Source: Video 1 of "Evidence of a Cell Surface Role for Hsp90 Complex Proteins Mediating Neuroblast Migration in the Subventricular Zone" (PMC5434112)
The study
The authors culture small explants of the anterior subventricular zone (SVZ) from early postnatal (P0-P7) Swiss mice in diluted Matrigel. Neuroblasts leave the explants in chains, moving over one another. The authors test whether Hsp90, Hsp70 and the co-chaperone HOP/STI1 play a part in this migration, using antibodies and inhibitors.

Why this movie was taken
It is the time-lapse test of an antibody against HOP/STI1 (1:200 in the medium). The first frame is labelled "Before Anti-STI1 Treatment"; from the supplementary text, segments during treatment and after removal of the antibody should follow, but their exact boundaries in the file are not known. Transmitted-light images in grey, single panel, no fluorescent marker, started after 1 day in vitro at 37°C and 5% CO2. Each segment covers about 4 h with a frame every 2 min, according to the supplementary legend. No scale bar or clock is visible in the frames shown.

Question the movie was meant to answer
Do the movement of the cells and the form of the chains differ before, during and after exposure to the antibody, and if so how?

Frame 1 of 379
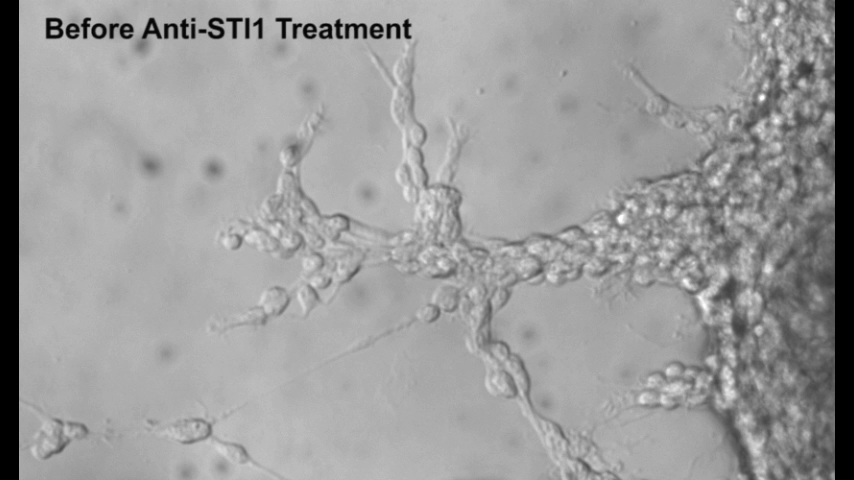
Neuroblasts born in the postnatal subventricular zone are leaving the explant, the dense cell mass at one side, as they would travel toward the olfactory bulb in the brain. From other work, each cell extends a leading process tipped by a growth cone, adheres to its neighbours, then pulls its nucleus forward by actomyosin contraction and microtubule traction. Because the cells use one another as substrate, a chain depends on adhesion that is continually made and released.

HOP/STI1 links Hsp70 to Hsp90 inside cells but is also secreted, and outside it can bind the prion protein. An antibody in the medium should mainly reach that extracellular pool, so the experiment asks whether the pool supports motility, cohesion or both.

Before treatment, after a day in culture, the explant has already produced a thick stream of packed cells that splits into thinner chains, some only one or two cells wide. Fine, splayed processes at the chain tips and on a short cluster budding from the explant edge suggest active probing of the Matrigel. A few cells lie beyond the chains, one apparently joined to the stream by a long, thin process, so contact is not always close. Speed and direction cannot be judged from one frame; this is the baseline form.

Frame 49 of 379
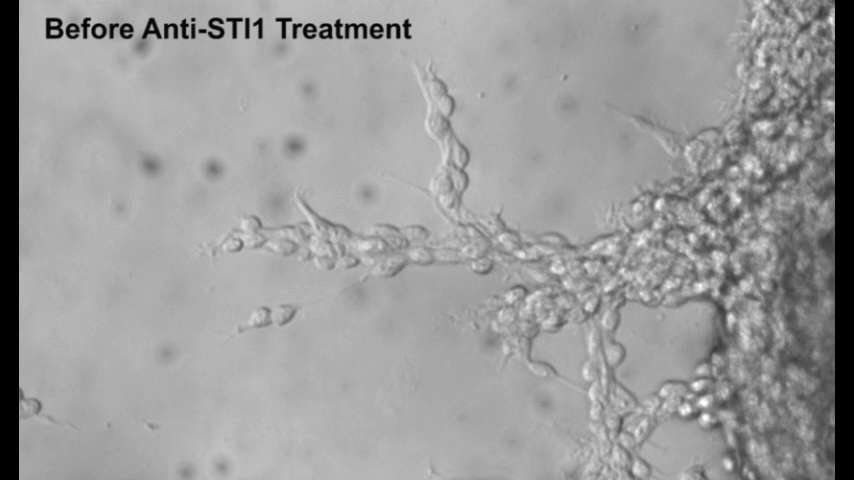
Before any antibody, the neuroblasts consolidate inward within about 1.6 h (at 2 min per frame), while the main chain's leading tip gains little ground. The fan of branches at the far end folds into one compact chain, and the lower chain's root shifts toward the explant. That chain meets the cluster budding from the explant edge, enclosing a cell-free gap. Cells probably slide along one another while contractile tension draws weakly anchored branches together; selective adhesion between neighbours could also zip them up.

The outlying cells use the long process linking them to the stream as a track, and they use it to come back. From about frame 7 at least five cell bodies leave the outlying group one after another and cross inward; the first covers roughly six body lengths in 20 min. They pile up at the stream as a dense cluster with splayed processes, and by about frame 37 the track is lost. Two cells from the fan remain beyond the chain, joined to it by a fine process.

The earlier picture of simple outward travel needs revising: the area covered by cells beyond the explant falls by about a quarter, so later branch loss or retraction alone would not show an antibody effect.

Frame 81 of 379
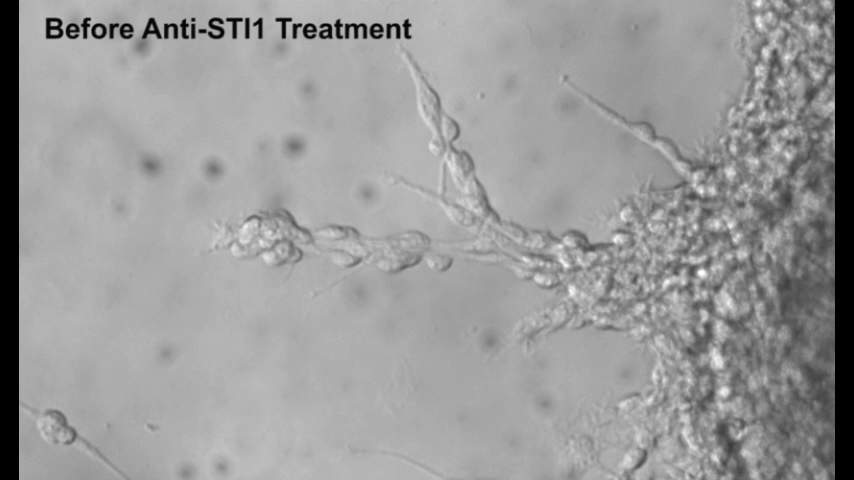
Over about 64 min, still before antibody, the neuroblasts fold the lower chain into the explant while moving along the main one. The chain bordering the cell-free gap sweeps inward as the explant side stays nearly still; the gap narrows, rounds up, then closes quickly near the end. This suggests a cohesive bridge under contractile tension, although cells crowding in could also help.

On the main chain, a clump of cells moves outward and gathers behind a nearly stationary tip, leaving the chain thinner near its base. Cells are thus using their neighbours as a track, and cell movement and chain extension are separable readouts. The two outlying cells move back and join this chain, so detachment is reversible. A distant bipolar cell also shifts toward the explant.

Meanwhile, neuroblasts at the explant's upper edge extend a longer leading process with cell bodies strung along it, probably starting a new chain. Untreated migration is therefore bidirectional and strongly cohesive, but so far its net balance is inward: the area covered by cells beyond the explant is now only about 55-65% of that at the first frame.

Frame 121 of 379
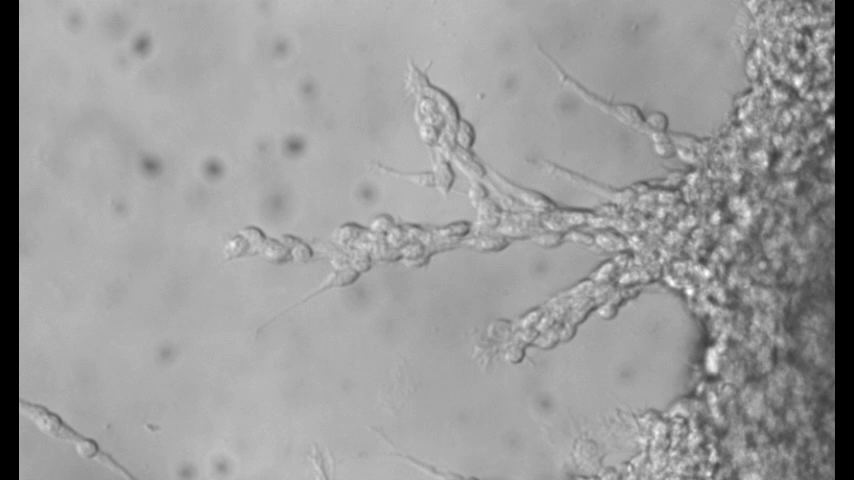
Neuroblasts rebuild a lower chain over these 80 min, showing that the earlier inward folding was not a lasting loss of outgrowth. A spur with splayed processes lengthens from the explant edge, at first only one or two cells wide; cell bodies then fill it into a thick, blunt chain. Below its root the explant margin recedes into a smooth arc, probably through contraction along cohesive edge cells, perhaps with cells draining into the chain. The area covered by cells beyond the explant recovers by roughly a fifth from its low, still well below the start.

On the main chain, the clump at the tip spreads back toward the explant while cells refill the thin base. Only a few remain at the tip, which hardly moves, so traffic again runs both ways on a stable scaffold. One neuroblast bulges from the chain's side behind a lengthening leading process, probably starting to leave. The upper branch thickens near its tip.

The "Before" label ends after frame 119, but the scene runs on without a break, so these last frames still belong to the baseline of about 4 h. That baseline holds a strong net retraction followed by partial regrowth, which any treatment effect must exceed.

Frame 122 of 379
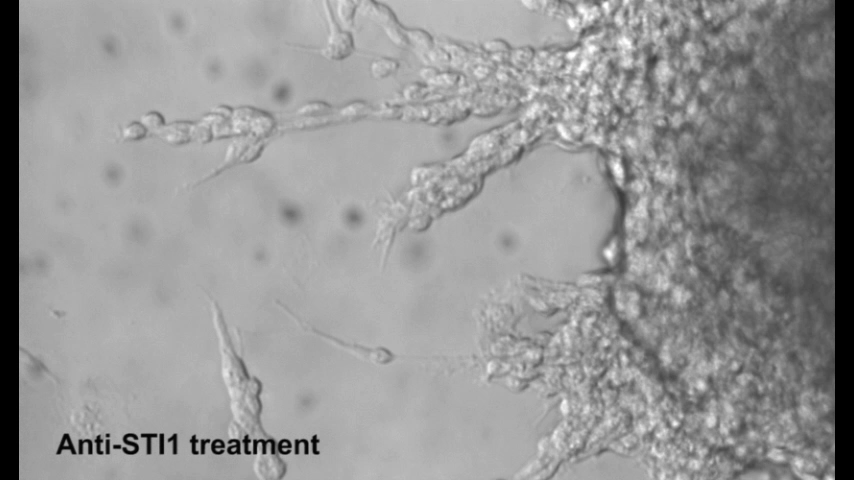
The neuroblasts enter the antibody segment with their chains still cohesive, so this frame is a starting point for treatment, not its result. It shows the same explant after repositioning. The changes are too large for one 2 min step, so an unrecorded interval probably separates the frames.

During it, cells on the main chain moved outward and gathered behind a tip that kept about the same distance from the explant, leaving a thin strand nearer the explant. The upper branch's root shifted toward the explant, leaving a round cell in the angle. The neuroblast at the chain's side has shortened its leading process. The lower chain remains thick, with a longer process at its tip, and the arc beside it is still smooth, probably under tension.

All this lies within the baseline behaviour. Below, a cell trailing a fine process from a fringed cluster and a separate chain are now visible, extending the baseline.

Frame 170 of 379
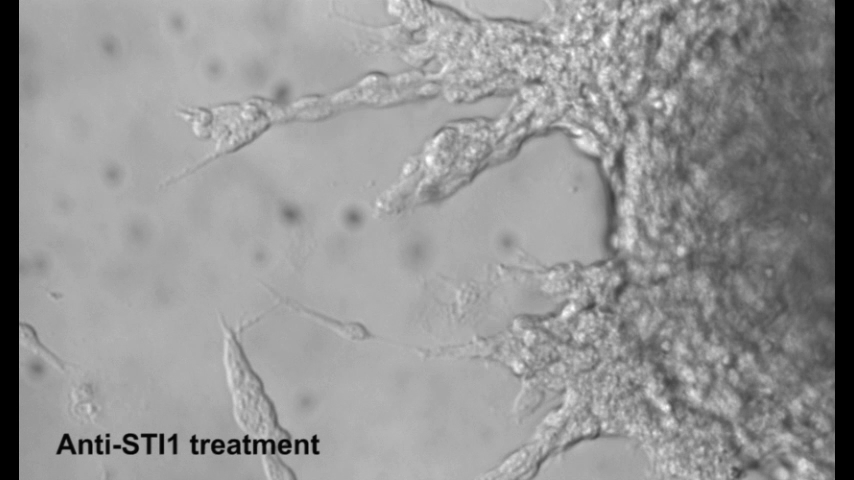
Over the first 96 min under the antibody label, the neuroblasts keep moving and hold most of their ground; withdrawal only begins near the end. The main chain's tip stays almost stationary until about frame 160, some 75 min in, then withdraws toward the explant within the next half hour, while cells refill its thin base. The upper branch draws back into the stream from about frame 146, taking in the cells beside it. On the lower chain, cells crowd into a smoother swelling beyond a narrowed base, and the long process at its tip is lost, but the chain does not yet shorten. The total area covered by cells beyond the explant is almost unchanged.

Contractile tension and adhesion may be starting to win over protrusion and anchorage to Matrigel; blocking extracellular STI1 could cause this. However, branches also folded inward untreated, so only the retreat of the main tip, which held throughout the baseline, departs from it, and ageing of the culture remains possible.

Motility is not abolished: the isolated cell moves slightly away from the explant and makes contact, through its leading process, with the separate chain, and the process beside the main chain lengthens. Beside the explant's lower lobe, a ragged fringed cluster is left behind as its neighbours withdraw.

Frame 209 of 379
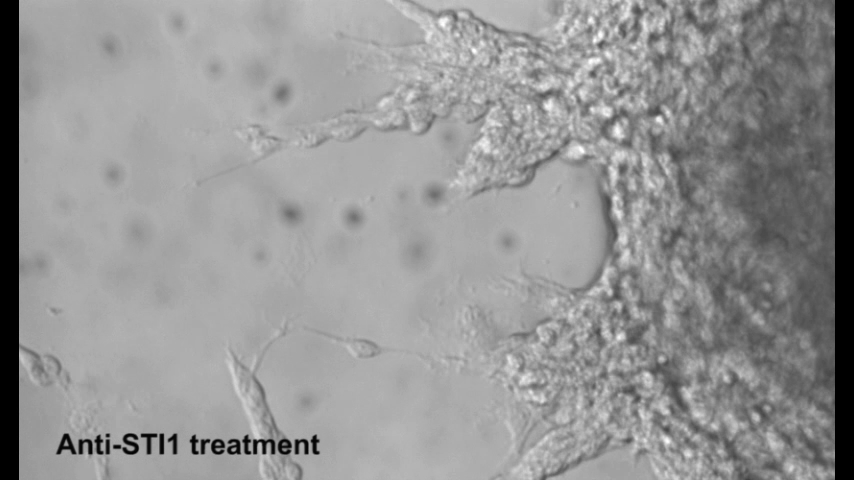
About 2.9 h under the antibody label, the neuroblasts' retreat has become general, but it is directed movement rather than arrest. From about frame 183 the lower chain draws steadily back into a broad stub. On the main chain, cells leave the distal clump toward the explant, so the outer half thins into a beaded strand. A rounded tip cell holds its place until about frame 206, then moves more than two body lengths inward within about 6 min, as if an anchor had given way. The lower lobe's projections shorten too. The area covered by cells beyond the explant falls by about a sixth over this interval.

The tip of the long process beside the main chain stays fixed in the Matrigel while the cell bodies behind it withdraw, and fine processes also remain beside the upper stream and lower lobe; these are probably retraction fibres, meaning that traction or sustained outward movement fails before every contact with the Matrigel is lost.

The isolated cell stops advancing and begins to edge back, and the separate chain backs away while keeping its link to that cell. Simultaneous shortening of several chains fits an antibody effect, but several branches also folded together early in the untreated baseline, so it is the loss of the main tip that stands out; culture ageing remains possible until washout.

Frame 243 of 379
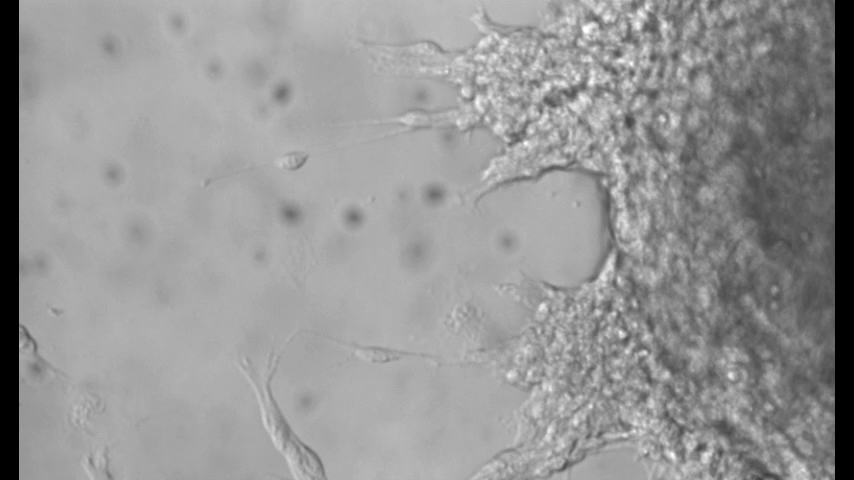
By the end of about 4 h under antibody, the neuroblasts have largely dismantled the main chain by moving back into the stream, which becomes a compact, rounded mass. The beaded strand shortens steadily; between about frames 232 and 237 its outermost cell separates as its neighbour withdraws, leaving only fine threads toward a spindle-shaped cell at the stream's edge. That outer cell drifts slightly inward while its distal process stays anchored, so adhesion to Matrigel is not lost everywhere. Inward traction probably exceeded local cell-cell adhesion there, although the main mass stays cohesive.

The lower chain narrows to a pointed flap as its cells merge with the stream, while retraction fibres persist beside the upper stream. The lower lobe rounds up, and the isolated cell, still bipolar, shifts back toward it. The separate chain retreats but keeps splayed processes.

Motility and protrusion therefore persist, but the net balance is inward: the area covered by cells beyond the explant is now about half that at the start of treatment. A loss nearly as large occurred in the first 2.7 h before antibody, when outlying cells and branches folded in; here the main chain itself goes and nothing is rebuilt. The label is gone without a jump in the scene, so this is probably the last treatment frame; recovery after antibody removal remains the test against culture ageing.

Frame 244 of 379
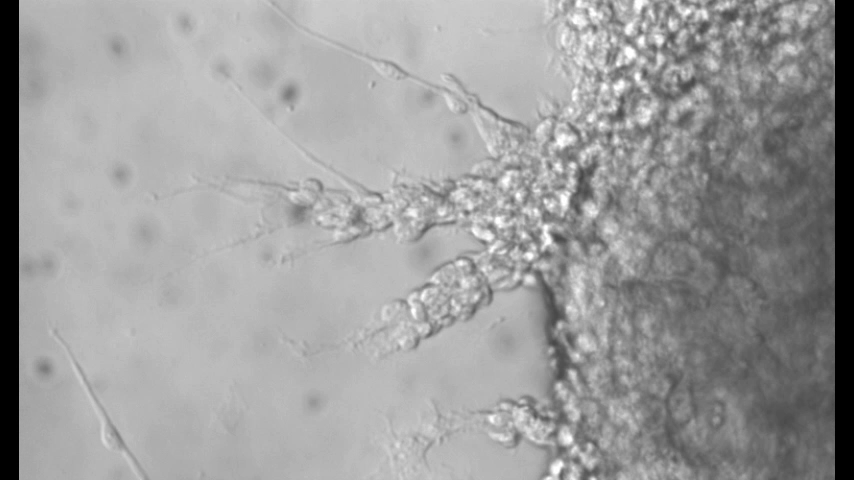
The neuroblasts have rebuilt chains, so the retreat under antibody was reversible, not a loss of viability or of the ability to migrate. The change is too large for one 2 min step, so an unrecorded interval, probably antibody removal and repositioning, separates the frames. A matching pair of small round structures and the smooth explant margin suggest this is the same explant.

The rounded stream is again a chain several cells wide with long processes fanning from its tip, and the flap beside it has become a thick, blunt chain. Of the lower lobe, only its upper edge would fall in this view; there, a small cluster with branched processes stands on a now clear margin, so the fate of the lobe itself cannot be judged. The strand carrying cell bodies at the upper edge lay mostly outside the earlier field, so it may not be new.

Restored protrusion, with cells refilling these chains, argues against irreversible culture ageing and fits released extracellular STI1. However, no "after" label is visible, and baseline chains also regrew after folding inward.

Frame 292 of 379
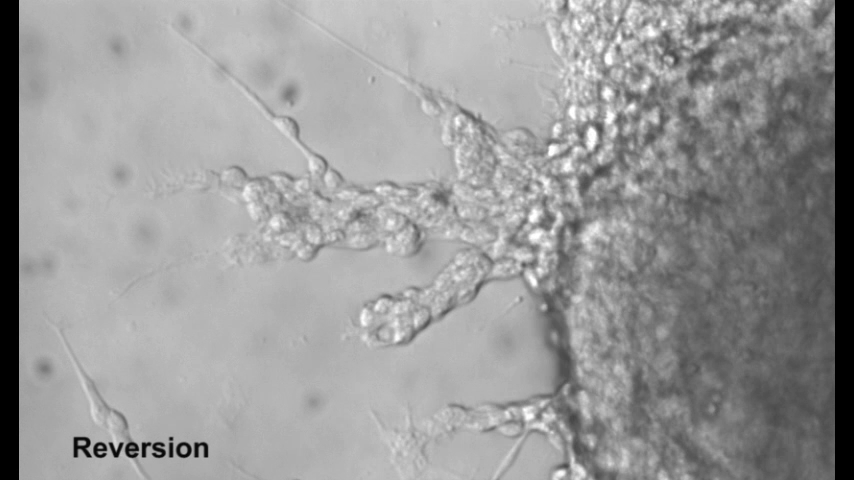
With the "Reversion" label confirming the post-antibody segment, the neuroblasts resume net outward migration over these 96 min. Main-chain cells advance mostly by about frame 268, moving into ground already spanned by their distal processes. The front then nearly stalls while the chain behind it broadens, so processes probably establish anchorage before traction brings bodies forward. From about frame 268, cell bodies also appear on the long side process and move outward along it.

Migration remains bidirectional: bodies on the upper strand first move inward, then cells fill its base into a thick branch. The small lower cluster stretches into a narrow chain and sends out a second process. The neighbouring blunt chain loses its tip fringe and gathers cells into a rounded head without retreating, so fringe loss is a poor marker of antibody action.

This recovery fits relief of extracellular STI1 blockade, although fresh medium could also contribute; an irrelevant-antibody control would separate these.

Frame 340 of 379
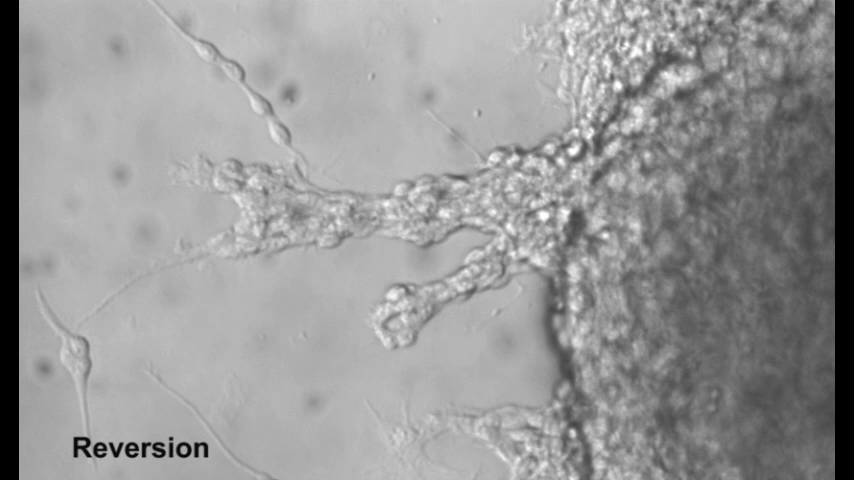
After antibody removal, the neuroblasts keep the main chain extended and redistribute within it, so the recovery holds but is selective rather than uniform. Its front gains almost no ground over these 96 min, and the middle of the chain narrows between a forked tip and a broad base.

Meanwhile, cells on the side process move outward, with the quickest redistribution after about frame 324; by frame 340 four bodies are strung along it. They probably use the process as a track and advance by intermittent nuclear pulling. The lower fork's long process now reaches toward the isolated bipolar cell, which moved early and then paused with a leading process pointing away from the fork, so they probably touch.

The upper branch folds into the stream by about frame 332, leaving a fine process, and the lowest chain's cells gather toward the explant, closing the gap beside it. Local retraction is therefore not specific to antibody. What sets this segment apart from the antibody one is that the main chain keeps its tip and the area covered by cells stays steady while such branches come and go.

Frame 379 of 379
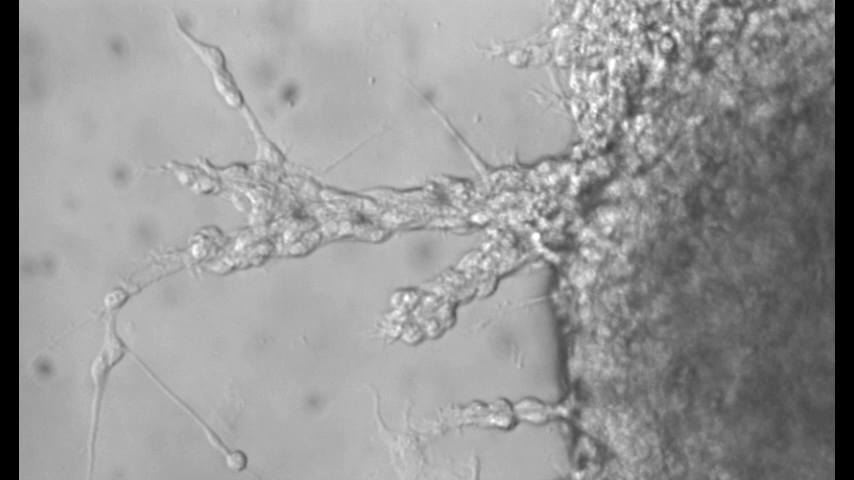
Over the last 78 min of reversion, the neuroblasts maintain the main chain and strengthen links beyond it, with no repeat of the general retreat under antibody. The isolated cell turns: between about frames 340 and 352 it withdraws the leading process that pointed away, and its body then moves toward the lower fork along their shared process, where a clump of chain cells gathers. This suggests that contact redirects a cell's polarity. A rounded body separates at its front from about frame 359; this could be a second cell or a swelling ahead of the nucleus. A nearby process joins the isolated cell by about frame 364, and a rounded body enters view along it at about frame 369, then stays put.

Traffic still reverses locally. On the side strand, the inner bodies return to the chain while the outer pair stays out. The lowest chain thins to nearly single file as its neighbours clear, whereas the explant's upper edge sends out a new short chain.

Across the movie, antibody exposure coincides with delayed withdrawal of the main chain and compaction, not loss of motility or cohesion. Recovery is compatible with extracellular STI1 supporting chain extension, but the untreated explant also lost much of its outgrowth and regrew part of it, so one explant without control antibody cannot prove it.

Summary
Neuroblasts use one another as substrate, so chain form depends on protrusion, Matrigel anchorage, contraction and reversible cell-cell adhesion. Before antibody (frames 1–121, about 4 h), the cells moved both ways along the chains. Outlying cells came back along a long process, branches folded together and one chain folded into the explant by about 2.7 h, so the area covered by cells beyond the explant fell to about 55–65% of its start. Cells then built another chain and regained part of that area, while the main chain's tip held its place.

Under the antibody label (frames 122–243, about 4 h), the main tip held for about 75 min. Several chains then shortened together and cells returned to the stream, leaving probable retraction fibres and a few anchored outlying cells. By frame 243 the main chain had largely collapsed into a compact mass and the covered area was about half that at the start of treatment.

After an unrecorded interval, chains were present again at frame 244. During reversion (about 4.5 h), the main chain advanced mostly in the first 50 min, then stayed extended and linked to outlying cells, while smaller branches still folded or thinned. Contraction outweighing protrusion and anchorage would explain the retreat, but no forces or molecules were measured.

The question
Partly. Before antibody, cells moved both ways, with a strong net retraction of outlying cells and branches (to about frame 81) followed by partial regrowth; the main tip held throughout. Under antibody, cells stayed motile and mostly cohesive, but the main tip withdrew from about frame 160, other chains followed from about frame 183, and nothing was rebuilt by frame 243. Afterward, chains were extended again (frame 244), advanced until about frame 268 and were largely maintained to frame 379.

The loss of the main chain is the clearest difference; the amount of area lost under antibody is only slightly larger than the early untreated loss. A difference in individual cell speed is not established. Local folding and fringe loss occurred in all segments, so neither marks an antibody effect. In the study's companion movie with anti-Hsp90, made on a different explant and a differently shaped outgrowth, gaps opened between cells without a comparable collapse, which argues only weakly that adding an antibody is not enough by itself. One explant, unrecorded intervals, possible medium changes and no irrelevant control antibody leave the role of STI1 unproven.

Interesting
First, the main chain held its tip for about 75 min under antibody, then withdrew; a last tip cell was pulled in within about 6 min (frames 206–209), while a neighbouring process tip stayed fixed. Anchors may weaken gradually and then fail one by one under tension. The delay is clear, the mechanism a guess. Traction-force imaging with labelled adhesions, plus myosin inhibition during antibody exposure, could test it.

Second, cells moved against the outward direction without antibody: at least five bodies crossed inward one by one along a single process (about frames 7–37), and an isolated cell withdrew one leading process and turned toward a chain that had touched it (frames 340–354). Direction may be set cell by cell, by contact. I am confident of these paths, less so of the trigger. Sparse nuclear labelling with centrosome tracking would show whether cells repolarise.

Third, thin processes often crossed the Matrigel before cell bodies appeared along them (from about frame 264 on the side process, and near the isolated cell by frame 369). They may be pioneer tracks. I am moderately confident, since bodies could belong to the process's own cell. Mosaic membrane labelling and laser cutting of processes would decide.

